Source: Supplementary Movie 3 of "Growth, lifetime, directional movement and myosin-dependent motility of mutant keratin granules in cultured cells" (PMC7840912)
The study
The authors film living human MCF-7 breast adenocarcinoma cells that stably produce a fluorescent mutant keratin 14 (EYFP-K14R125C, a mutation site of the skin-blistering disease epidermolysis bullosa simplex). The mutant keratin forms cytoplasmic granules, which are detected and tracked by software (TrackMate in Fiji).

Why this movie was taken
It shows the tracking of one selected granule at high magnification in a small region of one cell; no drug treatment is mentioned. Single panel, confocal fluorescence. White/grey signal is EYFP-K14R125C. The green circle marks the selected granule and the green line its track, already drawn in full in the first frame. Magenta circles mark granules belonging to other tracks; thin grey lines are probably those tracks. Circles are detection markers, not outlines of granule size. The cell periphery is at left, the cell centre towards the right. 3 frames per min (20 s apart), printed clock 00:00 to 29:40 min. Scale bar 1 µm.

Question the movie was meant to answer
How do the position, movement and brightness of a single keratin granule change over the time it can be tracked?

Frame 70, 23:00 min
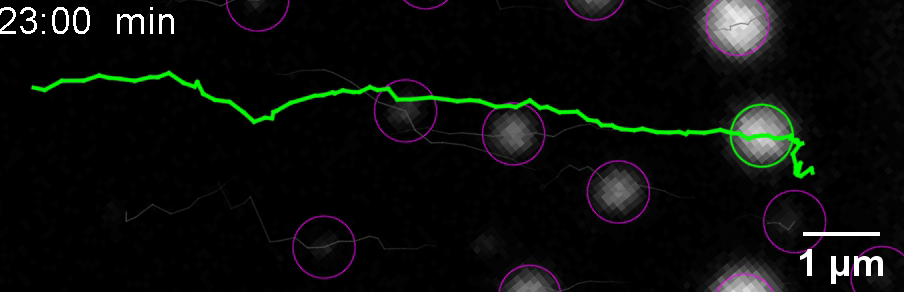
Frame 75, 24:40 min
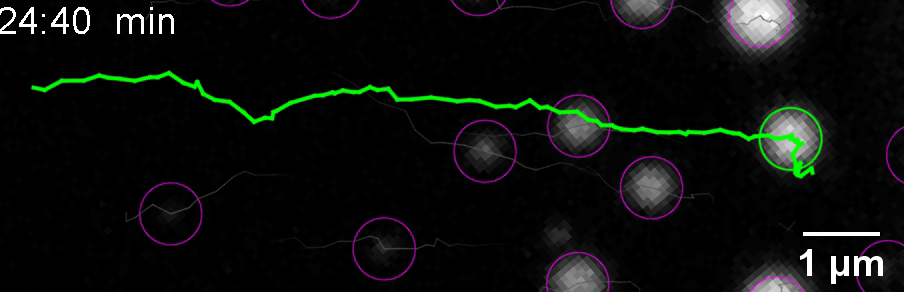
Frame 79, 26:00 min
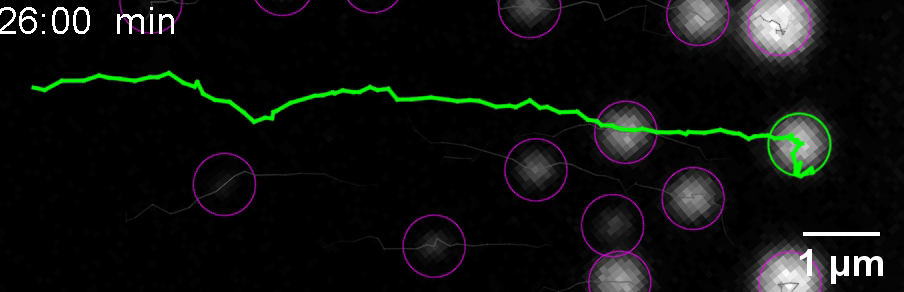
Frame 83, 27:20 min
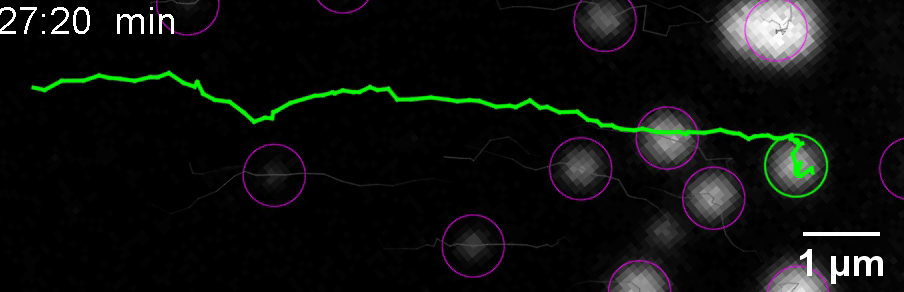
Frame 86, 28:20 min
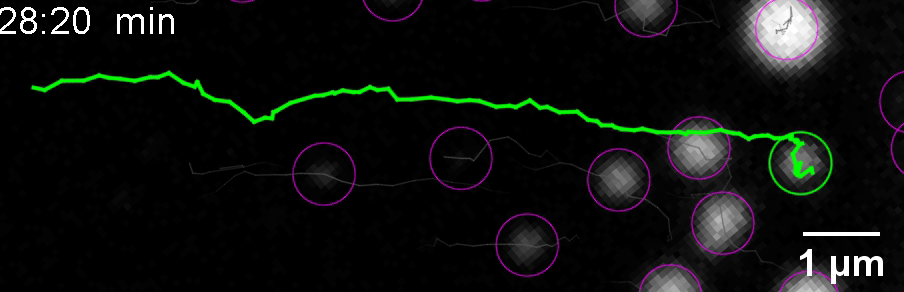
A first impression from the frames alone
Keratin leaves the granule at a nearly constant absolute rate, not as an exponential decay. Seen: chaining the note estimates gives EYFP-K14R125C at about 1.0 of peak at 24:40, 0.88 at 26:00, 0.65 at 27:20, 0.4 at 28:20, 0.2 at 29:20 and 0.1 at 29:40. That is close to a straight line of about 0.2 of peak per min after a slow start. The unfused neighbour also loses similar absolute amounts per minute (18:20-21:00). First-order release would slow as the granule empties, and surface-limited release would also slow, though less. Inference: a saturated step, such as a limiting kinase, chaperone or exit route, may set the rate. The 5 min loss is also several times faster than the roughly 20 min gain, so disassembly is probably not just assembly in reverse.

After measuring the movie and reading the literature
Keratin granules empty at a near-constant rate
One clump of mutant keratin loses brightness almost in a straight line before vanishing, as the authors already reported, but in one cell brighter clumps usually lost it faster, so a single fixed unloading speed is not supported.

What could not be tested comes first: no movie images or perturbs a kinase, chaperone or exit route, and the size comparison below comes from one cell shown as a compressed projection. Mechanism is therefore inference.

Mutant keratin granules form near the cell edge, grow while drifting inward, and dissolve near the thicker cell centre. The first reader saw the selected granule dissolve in a nearly straight line and proposed a saturated step.

The line is real for that granule. Flux falls by about 0.22 of peak per minute from frame 78 to 90, and a line fits far better than an exponential or constant surface erosion. The granule is not clipped, and it shrinks instead of blurring. The authors' Movie 5 curve agrees (r=0.998). It is also already published: 'almost linear kinetics', with this granule plotted in Fig. 4C.

It is not exact or universal. In Movie 2 a line beats an exponential in 73 of 92 tracks and loses in 19. The median curve there is S-shaped. In the fused granule of Movie 4, several curved laws fit better than a line.

Loss is faster than gain: 1.4 against 4.3 minutes between 25 and 75% in 45 Movie 2 tracks.

One fixed unloading capacity is poorly supported. Absolute slopes differ 2.4-fold among three granules, if display scaling is equal. Across 92 tracks, loss rate rises with peak brightness to the power 0.90 (95% CI 0.73-1.04). At equal remaining brightness, granules with higher peaks lost faster (rho 0.68, 0.59 and 0.45 at three levels), in 65 to 75% of pairs. A simple brightness-gain difference should make them narrower at equal flux; they were slightly wider.

Results against my reading: holding spot width fixed weakens the effect (partial rho 0.62, 0.48, 0.25). Granules with a brightness jump, probably fused, do not show it significantly at the two higher levels (n=20 and 24). The latest third of tracks shows almost none at the top level. Larger granules also took somewhat longer to empty.

My preferred inference, at about even odds, is a drive that builds up after onset and acts on a shrinking granule. A ramped surface law has lower AICc than the line in all three closely measured granules and lower error in 68 of 92 tracks.

The nearest precedent for the size scaling is fuel-driven droplets, which decay exponentially. Saturable disassembly was modelled for keratin networks. What remains new is small: peak-dependent loss in one cell. Raw z-stacks from several cells would test it.

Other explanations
1. Saturated step with the same fixed capacity in every granule (first reader): about 10%. For: straight loss in the selected granule. Against: slope scales with peak in 92 tracks and differs at equal remaining brightness.
2. Capacity loaded in proportion to granule peak: about 15%. For: same size scaling and a straight line. Against: does not explain the slow start without an added lag. Untested.
3. Granule shape or contact: about 10%. For: high-peak granules are wider at equal flux and the effect shrinks when width is held fixed. Needs raw z-stacks.
4. Constant first-order release: under 3% for the selected granule, whose relative loss rate rises from about 0.1 to 1.8 per min. It is the best of five laws in 9 of 92 Movie 2 tracks.
5. Constant-velocity surface erosion: about 5%. Poor fit in the selected granule; better than the line in the fused one and in 21 of 92.
6. Display, focus or bleaching artefact producing the shape: about 7%. Against: no clipping, spot shrinks, authors' curve agrees. Display gamma of Movie 2 was not testable.

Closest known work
PMC7840912 (source; opened at passages): reports the near-linear fast loss of this same granule. Left as new: only the comparison of laws and the dependence of loss rate on peak brightness.
PMC9400878 (opened at passages): nearest for that remainder. Fuel-driven droplets in vitro shrink at a rate that scales with volume, starting together; same scaling. Differs: exponential decay (three droplets followed), synthetic. Left as new: living cell, keratin, non-exponential shape.
PMC4379186 (opened at passages): saturable exchange fits whole-cell keratin profiles better than linear exchange; same idea as the first reader's, but for networks, not granules.
PMC7177522 (opened at passages): K14 R125P model with particle loss proportional to particle concentration; says mutant rates were uncharacterised.
PMC4296509 (abstract only): phosphorylation promotes P granule disassembly.

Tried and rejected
Tests needed but not possible: raw z-stacks, drug perturbation of disassembly, a second cell for the size test, gamma check of Movie 2. Movie 3 to Movie 1 registration was ambiguous (best correlation 0.67 at a wrong scale). Movie 1 intensities clipped. A second neighbour chain failed after one frame. First bootstrap re-used one seed; redone. Defocus or hollowing of the selected granule: at equal flux its spot was mostly slightly narrower while shrinking than while growing, but wider in the last two frames, so neither is supported. Neighbour frames 51-57 are noisy and were not used for its slope; its fits in a check include them. Gain-only explanation of the history effect tested by spot width and not supported, but width itself explains part of the effect.

